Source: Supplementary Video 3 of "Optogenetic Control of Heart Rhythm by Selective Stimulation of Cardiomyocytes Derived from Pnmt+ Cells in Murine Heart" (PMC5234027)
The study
The authors crossed Pnmt-Cre mice with a reporter line so that cells that have expressed Pnmt (the adrenaline-synthesising enzyme), and their descendants, carry the blue-light-gated channel ChR2 fused to tdTomato. They test these cells with light in whole hearts, isolated tissue and single cells.

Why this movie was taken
It is the single-cell test. A ventricular cardiomyocyte of the Pnmt lineage, enzymatically isolated from an adult Pnmt-Cre/ChR2 mouse heart, is given pulses of 470 nm blue light (2-10 ms in the general methods; stimulation at 0.5-1 Hz). The movie appears to be a camera recording of the computer screen of an IonOptix sarcomere-length system (40x objective, 25 °C, sampled at 240 Hz). The lower strip is the live greyscale view of the cell, with yellow cursor lines; the line below it is probably the optical density profile of the striations. The upper panel plots a signal, probably sarcomere length, along a numbered axis, probably in seconds. No fluorescence is shown. No scale bar or clock is given.

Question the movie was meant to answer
Does a single isolated cell of this lineage respond mechanically to light pulses, and if so, how?

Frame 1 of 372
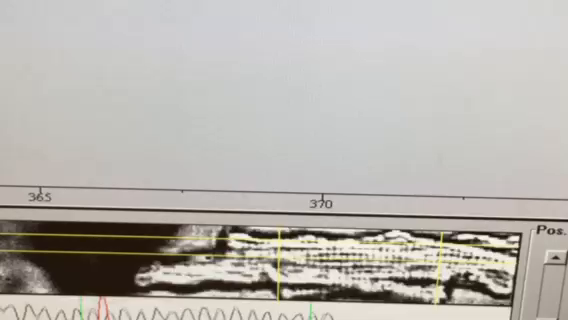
The system is one ventricular cardiomyocyte freed from its neighbours, so no pacemaker or gap-junction current from other muscle cells should drive it. It is packed with myofibrils, chains of sarcomeres whose alternating bands make the fine cross-striations visible between the cursors. The stepped, finger-like end fits a ventricular myocyte, in which such steps normally carry the intercalated discs that join cells.

In cardiomyocytes generally, depolarisation opens sodium channels and then L-type calcium channels; the entering calcium triggers release from the sarcoplasmic reticulum through ryanodine receptors, and calcium on troponin lets myosin pull on actin. SERCA and the sodium-calcium exchanger then clear calcium and the sarcomeres re-lengthen. Here ChR2, expected in the membrane because of the cell's Pnmt lineage, should pass inward cation current under blue light. The test is whether that current alone reaches threshold and engages this whole chain.

The cell looks intact and is probably relaxed: it is elongated, not rounded into hypercontracture, and its striations give an evenly repeating density profile with one sharp peak, probably the spectral peak for sarcomere spacing. No length trace appears in the visible plot yet, so one still frame cannot establish quiescence, and nothing here shows a light pulse or ChR2 itself.

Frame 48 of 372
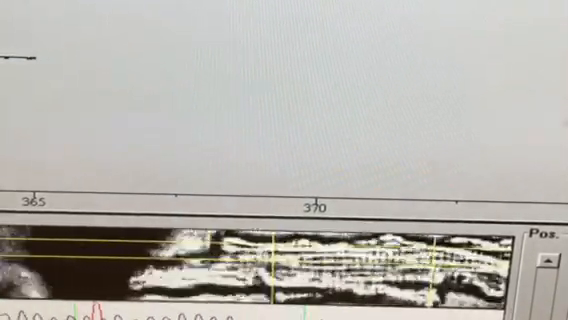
The myocyte twitched once, briefly, and then returned to rest. Midway through the interval its stepped upper end drew toward the cursor, the striations smeared and the spectral peak beside the profile moved outward, toward higher spatial frequency if that plot reports sarcomere spacing. Within about four movie frames ends, bands and peak were back. Movement relative to the cursor argues against camera shake, and the peak shift argues for real sarcomere shortening rather than the cell sliding.

The trace, now entering the plot, stays nearly flat up to about 365. If it is sarcomere length, the cell is in diastole: cytosolic calcium is presumably low and few cross-bridges are attached. This strengthens the earlier reading of a relaxed cell. Such quick re-lengthening fits calcium removal by SERCA and the exchanger, helped by elastic recoil of titin, rather than a calcium-overloaded cell stuck in contracture.

The twitch fell just before the visible part of the trace and no light flash was seen with it, so ChR2 triggering and spontaneous calcium release both remain possible.

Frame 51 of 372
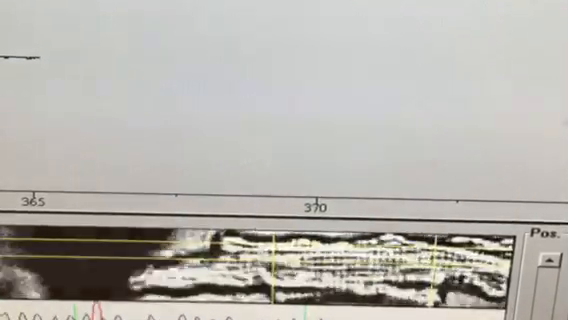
The myocyte stays at rest over this very short interval. Its stepped end keeps its distance from the cursor, the striations between the cursors stay in register, and the trace adds only a short flat stretch just past 365. If the axis is in seconds, that is about a tenth of a second, long enough for a mouse myocyte twitch to at least begin, so the cell was probably still in diastole, with SERCA and the exchanger keeping cytosolic calcium low and few cross-bridges attached.

The blurred patch beside the cell's upper end turns greyer and the contrast softens without any shortening. With no pulse marker, this cannot be taken as blue light arriving. A ChR2-triggered twitch could also lag a pulse by some milliseconds, so the stillness says nothing yet about whether the channel can drive this cell; it only provides a steady baseline.

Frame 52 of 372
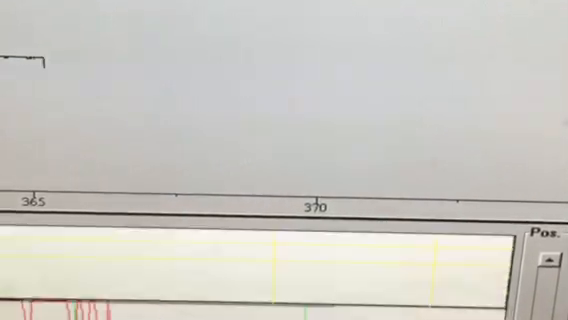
The myocyte has very probably just received a light pulse, so this is the first moment at which its ChR2 can be assigned a stimulus. The live view whites out completely, striations and cursor-spanned cell alike, as expected if 470 nm light floods the sarcomere camera; no cell movement could do this.

Under that light, ChR2 should open within about a millisecond and pass inward current, mainly sodium at rest, pulling the membrane from its potassium-held resting potential toward sodium-channel threshold. Neither current nor voltage is visible here.

The trace drops abruptly just after 365, but this should not be read as sarcomere shortening: with the striations saturated, the density profile loses its regular peaks and the length calculation fails. Calcium release and cross-bridge force would also normally lag the pulse by several milliseconds. The flash now gives a timing mark, preceded by a flat baseline, against which any twitch can be judged once the striations reappear.

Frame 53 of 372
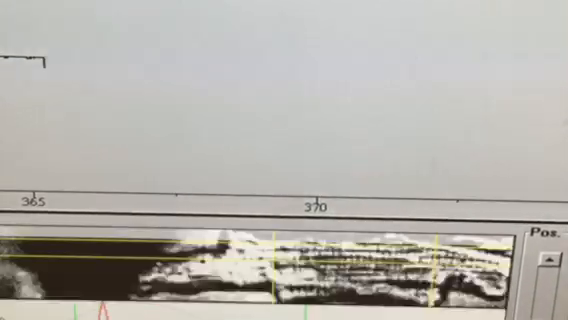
The light pulse has ended and the myocyte is already shortening, so the response is now being carried by the cell itself. Compared with just before the flash, its finger-like and stepped ends lie closer to the cursor, and the scattered peaks of the flash give way to a single peak that sits farther out than at rest, as expected for closer sarcomere spacing if that plot reports it. Light cannot pull the cell's ends inward as an optical effect, so this is mechanical.

The whiteout clears within one movie frame, which supports a brief flash. In other preparations ChR2 closes over roughly ten milliseconds or more once light stops. If its current reached threshold, sodium and L-type calcium channels would now sustain the action potential, with calcium release recruiting cross-bridges.

Cross-striations are still visible between the cursors, so the sarcomeres keep an ordered register while they shorten. The trace has not advanced past its drop, so the plot probably lags the live view and shows no contraction yet.

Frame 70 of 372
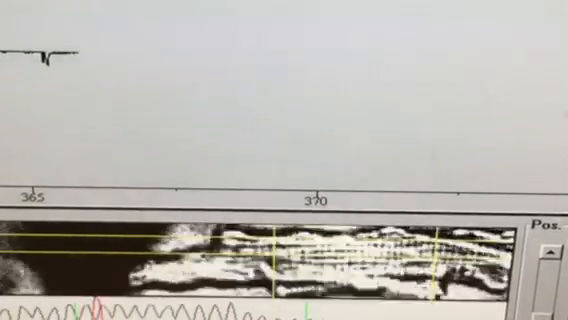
The myocyte twitched after the light pulse and relaxed fully. Its finger-like and stepped ends, already partly drawn in when the view cleared, moved farther in over the next movie frame, then went back out within about 0.1 s (if the axis is in seconds) and stayed there. The peak beside the striation profile moved out and back over the same time, as expected for shortening and re-lengthening if it reports spatial frequency.

The trace separates two events: the sharp flash artefact, then a dip that curves back to baseline and stays flat for roughly 0.4 s. Only the second looks like muscle. Its peak, roughly 0.1 s after the pulse, fits excitation–contraction coupling, and its quick recovery fits calcium removal by SERCA and the exchanger.

ChR2 current reaching threshold is the likeliest cause, but one pairing cannot exclude coincidence; repeated pulses would. The quiet baseline afterwards shows no after-contraction.

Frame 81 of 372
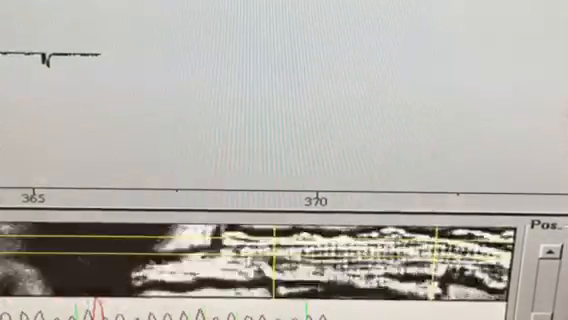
The myocyte stays in diastole, with no second contraction. The trace runs flat for roughly another 0.4 s (if the axis is in seconds), the finger-like end holds its distance from the cursor, and the spectral peak beside the striation profile keeps its position, so mean sarcomere spacing is unchanged. The patchy changes in striation contrast come and go without any shortening.

About a second has now passed since the flash, and the cell has contracted only once. A working ventricular myocyte normally holds a stable resting potential through its inward-rectifier potassium current and does not pace itself, and this silence fits that. It also gives no sign of the repeated calcium waves that an overloaded sarcoplasmic reticulum would produce. The pause makes a chance spontaneous twitch right after the flash somewhat less likely, without excluding it.

With stimulation at 0.5-1 Hz, the next pulse could come at any time, and the cell should be mechanically recovered for it.

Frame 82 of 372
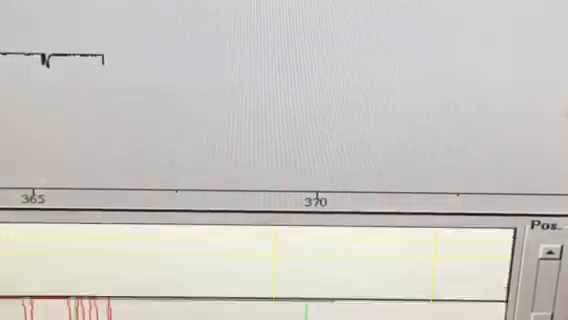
The myocyte has very probably been given its second light pulse, after staying in diastole until then. The live view whites out again, the spectral plot breaks into scattered peaks, and the flat trace drops vertically. As before, that drop is loss of the striation reading, not shortening; any contraction has yet to show.

The two drops lie about 1.0 unit apart on the axis once the tilt of the filmed screen is allowed for, which, if in seconds, fits pacing at 1 Hz. The twitch before the visible trace came one such interval before the first evoked twitch, so it too may have been paced, though no flash was seen then.

After a second at rest, sodium channels should have recovered from inactivation and SERCA should have refilled the sarcoplasmic reticulum. In other preparations ChR2 desensitises partly and recovers over seconds (PMC3772068), so its current may be slightly smaller now. A matching dip at the same delay would argue strongly against coincidence.

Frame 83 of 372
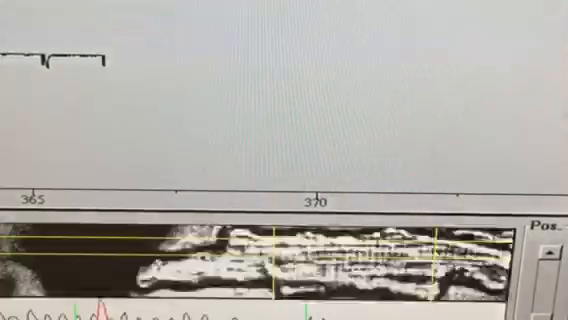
The myocyte has come through the second pulse and is again already shortening as the view returns. Its stepped and finger-like ends lie closer to the cursor than just before the flash, and the single spectral peak that replaces the scattered ones sits slightly farther out than at rest. Cross-striations stay visible between the cursors, so the sarcomeres keep a measurable regular spacing. The trace has barely moved past its drop, so the movement shows in the cell before it shows in the plot.

Shortening at the same stage after the first pulse makes this a repeat at a matching delay. In mouse ventricle generally, the action potential is brief and the sarcoplasmic reticulum supplies most of the activating calcium. ChR2 current would thus need only to start the process, and shortening would continue after the light ends. The test now is whether the ends move back out and the trace repeats its curved dip.

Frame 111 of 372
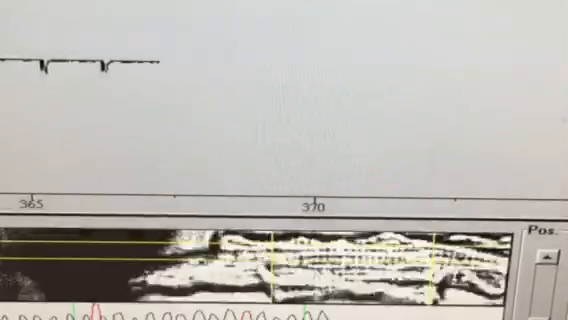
The myocyte answered the second pulse as it had the first, with one brief twitch and full relaxation, so chance spontaneous contraction is now an unlikely explanation. Its ends were drawn in farthest just after the flash, and within about 0.1 s (if the axis is in seconds) they moved back out from the cursor while the spectral peak returned to its resting position. The trace repeats the artefact drop, then a curved dip of similar delay and only slightly smaller depth.

That similarity fits an all-or-none action potential: once ChR2 current reaches threshold, sodium and calcium channels and sarcoplasmic-reticulum release probably set the twitch, so modest ChR2 desensitisation need not weaken it.

The sarcomeres then stay at diastolic length for about 0.8 s, with no extra beat, which suggests that calcium was cleared well. About one interval has passed since the second pulse, so a third may be due. The movie so far has no ChR2-negative control, so the channel's role still rests on the cell's genotype.

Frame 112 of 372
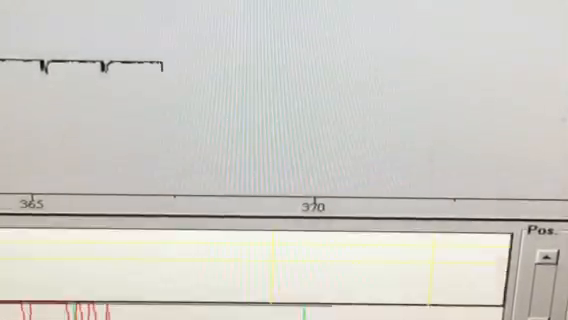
The myocyte has very probably received its third light pulse, again from full diastole. Its striations vanish in the same whiteout, and the trace, flat until then, drops vertically as the striation reading fails; that drop is not yet a contraction.

The three drops are evenly spaced, about 1.0 unit apart after allowing for the tilt of the filmed screen, so if the axis is in seconds the light is being delivered regularly at 1 Hz. The cell added no beat of its own in either gap, so the light, not an internal pacemaker, appears to set its rhythm.

With the same allowance, the trace reached this pulse at about the same level as before the first two. Diastolic sarcomere length therefore shows no visible creep, which suggests that SERCA and the sodium-calcium exchanger clear each beat's calcium before the next. ChR2 should now be passing inward current for the third time. A third curved dip would show that this current still reaches threshold despite any partial desensitisation.

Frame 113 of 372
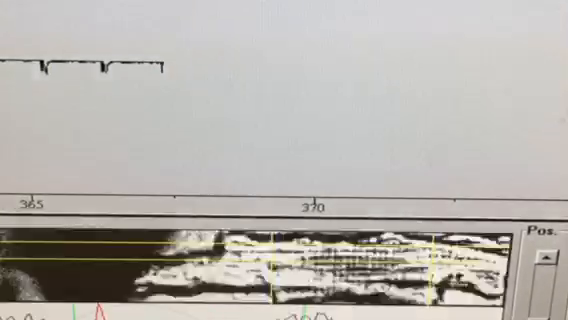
The myocyte comes out of the third pulse already shortening, as it did twice before. Its stepped end is drawn toward the cursor compared with just before the flash, and one main spectral peak, slightly farther out than at rest, replaces the scattered ones. Cross-striations are visible between the cursors, so the myofibrils keep a measurable regular spacing while they shorten. The trace has not moved past its vertical drop, so the contraction shows first in the cell itself.

The light is gone within one movie frame, whereas each earlier dip and recovery lasted longer. ChR2 current therefore probably acts only as a trigger, with the cell's own channels and sarcoplasmic-reticulum calcium carrying the rest of the twitch.

A direct effect of blue light, such as heating, is a less likely trigger for such repeatable twitches, but only a ChR2-negative cell could exclude it. The next evidence is whether the ends move back outward and the trace makes a third curved dip.

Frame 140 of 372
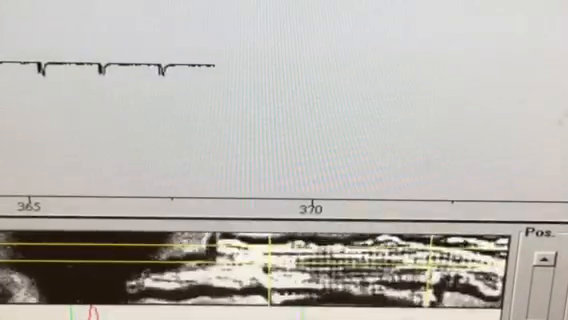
The myocyte answered the third pulse as it did the first two, with one quick twitch and full relaxation, so light-evoked excitation is now much the likeliest cause. Its ends, drawn in just after the flash, were back out from the cursor about 0.1 s later (if the axis is in seconds), while the spectral peak returned toward its resting position, as expected for sarcomere re-lengthening. The trace shows the artefact drop, then a curved dip that bottoms about 0.1 s after the drop and has largely recovered by 0.2 s.

The dips are similarly deep, so any ChR2 desensitisation has not left the current below threshold, and sarcoplasmic-reticulum release probably recovers enough between beats. The cell then stays in diastole for about 0.8 s without an extra beat, so nothing suggests calcium overload. At this rhythm, a fourth pulse is almost due.

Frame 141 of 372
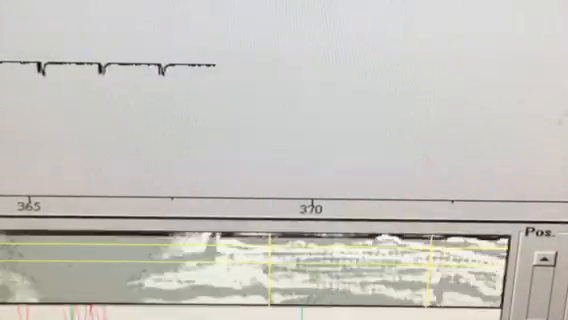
The myocyte is very probably receiving its fourth light pulse, again from diastole, and has not yet visibly shortened. Its striations wash out and the single spectral peak breaks into scattered ones, as in the earlier flashes. This time its outline survives, with the finger-like end as far from the cursor as in the frame before. Contraction following the light, not coinciding with it, is what a ChR2-triggered action potential predicts, because calcium release and cross-bridge recruitment take several milliseconds. The partial whiteout is probably a blend of screen images before and during the flash, however, so it cannot time that delay.

The trace is still flat and stops about 0.1 unit short of where the fourth drop should fall, so the plot probably lags the live view slightly. The pulse thus fits the same rhythm of 1 Hz (if in seconds), again with no extra beat beforehand. Whether the current reaches threshold a fourth time remains to be seen.

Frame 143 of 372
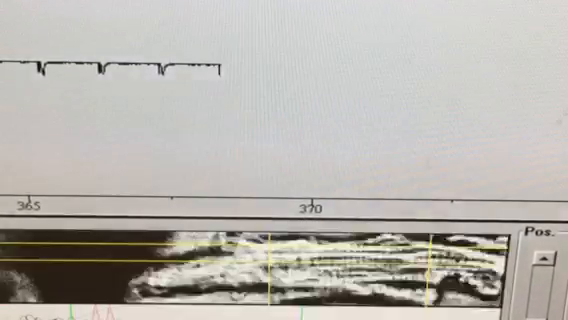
The myocyte has now taken its fourth pulse and is beginning to shorten. The view went fully white and then cleared, and the trace dropped vertically about 1.0 unit after the third drop, confirming the partial whiteout as the start of a regular pulse. Two neighbouring spectral peaks replace the scattered ones: one near its resting place, the other about where the peak sat in the strongest shortening of earlier twitches. The ends also look doubled, with one outline still at rest distance and another drawn in. This frame therefore probably blends a screen image from the latent period or earliest shortening with one from the twitch, rather than showing sarcomeres of unequal length.

If so, ChR2 current has reached threshold a fourth time, and calcium release and cross-bridge attachment are now building. The trace cannot confirm this yet, because it stops at its drop; a curved dip should follow.

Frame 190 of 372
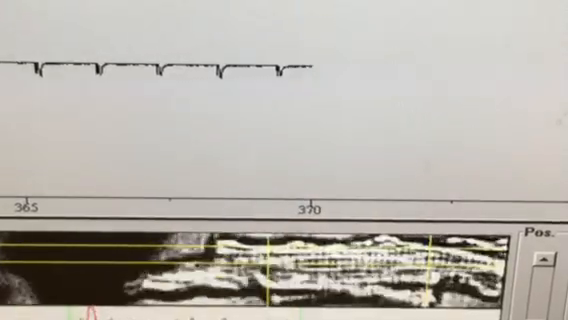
The myocyte completed its fourth twitch and then contracted a fifth time. The fourth drop on the trace is followed by a curved dip and full recovery. In the fifth twitch the finger-like and stepped ends were both pulled toward the cursor while the spectral peak sat farther out, toward higher spatial frequency if that plot reports it. Within about half a second both ends and the peak were back at rest. Shorter sarcomeres together with a drawn-in cell end are what cross-bridge cycling along the myofibrils predicts, and a light artefact would not move the ends.

The fifth drop comes about 1.0 unit after the fourth, again with no beat between. I infer that pulse from its artefact on the trace, since no whiteout shows in the live view; it probably fell between movie frames. The dips vary slightly in depth without steady decline, so calcium release probably holds up and ChR2 current still reaches threshold. The trace then stays flat, consistent with diastole.

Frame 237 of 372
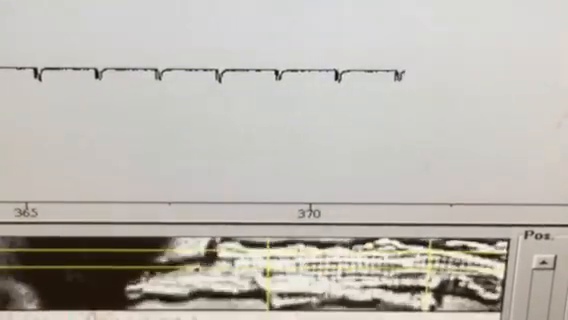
The myocyte contracted a sixth and then a seventh time, and is now finishing relaxation from the seventh. Both twitches show in the cell: about one interval apart, its stepped and finger-like ends were drawn toward the cursor and the striations smeared, and each time the ends were almost back within about 0.1 s (if the axis is in seconds). The trace adds two more artefact drops, each followed by a separate dip. The sixth recovers to the flat diastolic level; the seventh is still climbing back, while the ends are already near their resting distance. The live view probably runs slightly ahead of the plot, so the cell may be more relaxed than the trace tip suggests. No whiteout was seen, so the pulses themselves rest on the artefact drops.

The drops remain about 1.0 unit apart, with no beat missed or added. Seven one-to-one responses make coincidence very unlikely and suggest that ChR2 current, despite any desensitisation, keeps reaching threshold. A steady diastolic level implies that SERCA and the sodium-calcium exchanger probably balance calcium release and entry on each beat. Light alone still cannot be pinned to ChR2 without a negative cell.

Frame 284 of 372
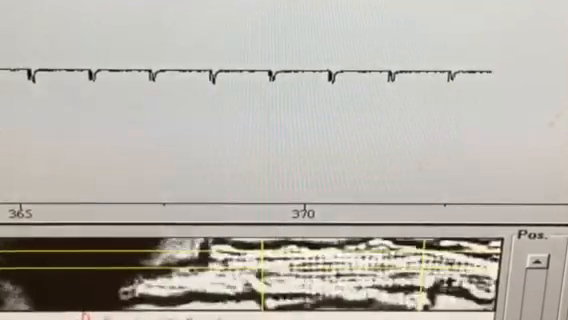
The myocyte finished its seventh relaxation, contracted an eighth time and is back in diastole. The eighth twitch shows in the cell, whose ends drew toward the cursor one interval after the seventh and were close to resting distance within about 0.1 s (if the axis is in seconds). The trace shows the seventh dip returning to the flat level, then a new artefact drop about 1.0 unit later with its own dip and recovery. No whiteout was seen, so I infer that pulse from its artefact.

The last two dips are the shallowest so far, and the stepped end also moved in only about two-thirds as far as in the first six light-paced beats. The two measures agree, so shortening was probably somewhat weaker, although the movie may have missed the exact peak. This would more likely reflect slightly less sarcoplasmic-reticulum calcium release than weaker ChR2 current, since a current still reaching threshold should trigger a full action potential.

Diastolic length remains steady and no extra beat appears, so calcium removal probably still keeps pace. The next pulse is due in roughly 0.3 units.

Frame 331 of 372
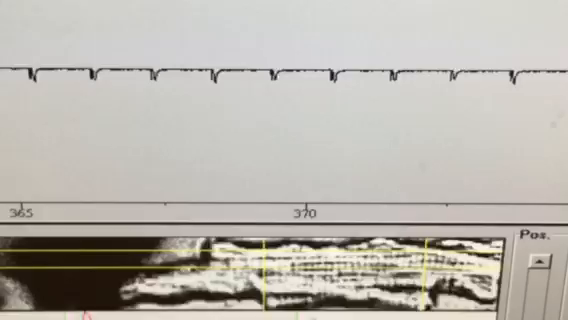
The myocyte contracted a ninth and a tenth time and is back in diastole. Both twitches show in the cell, one interval apart: its ends drew toward the cursor and the striations smeared, and after the tenth, ends and bands were back at rest within roughly 0.3 units. The ninth is also complete on the trace: an artefact drop about 1.0 unit after the eighth, then a curved dip and flat recovery. The tenth pulse and dip would fall just beyond the visible plot, so I infer that pulse from the rhythm.

The ninth dip is about as deep as the early ones, and the stepped end's inward movement is again larger over these two beats than in the eighth, so the weaker beats seven and eight were not the start of a decline. Sarcoplasmic-reticulum release therefore probably holds up, and ChR2 current, if partly desensitised, still reaches threshold. The cell follows the light beat for beat with no extra contractions, and diastolic length shows no drift, so its calcium removal probably keeps pace.

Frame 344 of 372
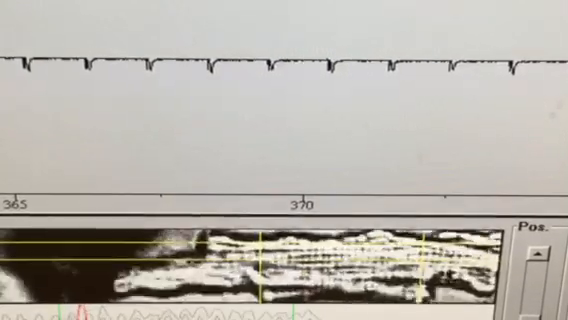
The myocyte stays in diastole after its tenth twitch, with no extra beat and no further shortening. Both ends hold their distance from the cursor, and the spectral peak keeps its resting position, as expected if mean sarcomere spacing is unchanged. The out-of-focus patch beside the upper end brightens briefly, but neither the cell nor its striations wash out with it, so I do not read it as another pulse.

By the established rhythm, this stretch covers roughly 0.45 s (if the axis is in seconds), late in the gap between pulses. A spontaneous calcium wave or delayed after-contraction would be expected to move the ends or smear the bands here, and none does. The sarcoplasmic reticulum is therefore probably not overloaded after ten paced beats, and the resting membrane probably remains stable until light arrives. The tenth dip would still lie just outside the visible plot, so that beat rests on the movement of the cell alone. The next pulse should be due in about 0.25 units.

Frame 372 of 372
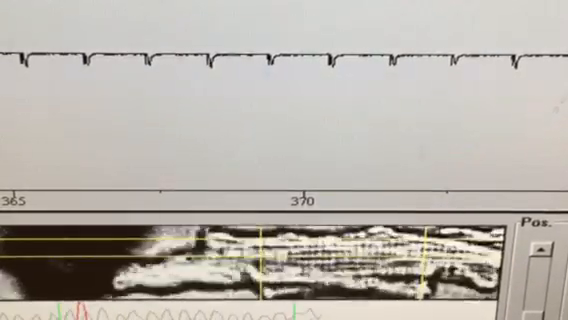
The myocyte contracted an eleventh time, on schedule, and the movie ends with it back in diastole. Roughly 0.3 units into the interval, when the next pulse was due, both its ends drew toward the cursor, the spectral peak moved outward and the striations smeared. Within about 0.2 units ends, peak and bands were back at rest. I saw neither flash nor dip for this beat, so its pulse is inferred from the rhythm, but the contraction itself is clear and about as large as the early ones. The tenth is now firmer too: the edge of its artefact drop briefly entered the plot, one interval after the ninth.

Across the movie, this isolated cell twitched at even intervals of about 1.0 unit, 1 Hz if the axis is in seconds, once per pulse wherever a flash or its artefact could be seen, and re-lengthened fully without extra beats. Light-evoked excitation therefore very probably engages the whole chain to sarcoplasmic-reticulum calcium release and cross-bridge cycling. ChR2 current is the likeliest trigger, but membrane voltage, calcium and a ChR2-negative cell were not shown.

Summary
This adult ventricular myocyte behaves as a quiet muscle cell that contracts once per light pulse. In such cells, depolarisation opens sodium and L-type calcium channels, and sarcoplasmic-reticulum release then drives cross-bridge cycling. ChR2 current probably starts this chain here.

The cell twitched twelve times, exactly 30 movie frames apart, with strongest shortening at frames 24, 54, 84 and so on to 354. After allowing for the tilt of the filmed screen, that interval is about 1.0 axis unit, or 1 Hz if in seconds. Flashes whited out the view at four pulses (frames 52, 82, 112 and 141-142); later flashes probably fell between movie frames. The trace holds nine artefact drops, from about 365.4 to 373.3, each followed by a curved dip. The twitch at frame 24 and the tenth and eleventh light-paced twitches (frames 324 and 354) rest on cell movement and rhythm, with only the edge of the tenth drop seen.

The cell's ends began to draw in within one movie frame of the first three visible flashes. Shortening peaked about 0.07-0.1 units after each pulse and had largely reversed by 0.15-0.2 units, presumably through SERCA, sodium-calcium exchange and titin recoil. Between pulses the cell stayed in diastole, with no visible drift or extra beat.

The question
The movie answers the mechanical question clearly, and the cause only partly. This single cell responds to light pulses with a brief twitch and full relaxation, one for one across nine drop-and-dip pairs (frame 372 shows all nine). At each twitch the cell's ends moved toward the cursor, and where the spectral peak could be read it moved outward, so the dips are not only optical artefact.

The regularity makes coincidence very unlikely. That ChR2 is the trigger remains an inference from genotype: no fluorescence, voltage, calcium, ChR2-negative cell or unlit control is shown. Two outside points support it. In the study's whole-heart movie, light on the right ventricle did not override the sinus rhythm although light on the left atrium or ventricle did, and a review puts lineage cells at only about 2% of right ventricular myocytes (PMC7479933); this argues against a general effect of light or heat. In models fitted to ChR2 recordings, a 10 ms blue pulse suffices to start a cardiac action potential (PMC3772068).

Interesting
First, the cell added no beats of its own between pulses: outside the twelve twitches its stepped end stayed still. Pnmt lineage may therefore confer no pacemaking on adult ventricular cells. I am confident of the silence, but only over gaps of about one second. Minutes without light, with and without isoproterenol, under patch clamp would test this.

Second, twitch size varied. The seventh and eighth light-paced beats had the shallowest dips and also smaller end movements, about two-thirds of those in the first six, while the ninth dip was again as deep as the first and fourth. Two measures agreeing makes a real variation more likely, perhaps in calcium release, but they do not match beat for beat and the movie may miss the exact peak, so my confidence is low to moderate. Raw sarcomere length with simultaneous calcium imaging, comparing light with field stimulation, would separate these.

Third, the artefact on the trace lasts roughly 0.03-0.08 units, longer than a 2-10 ms pulse, and hides the start of shortening there. Either the light lasted longer, so ChR2 current could overlap and shape the twitch, or the detector recovered slowly. This leaves a trigger-only role for the light open; confidence is low to moderate. A photodiode record, varied pulse lengths and voltage recording would decide.

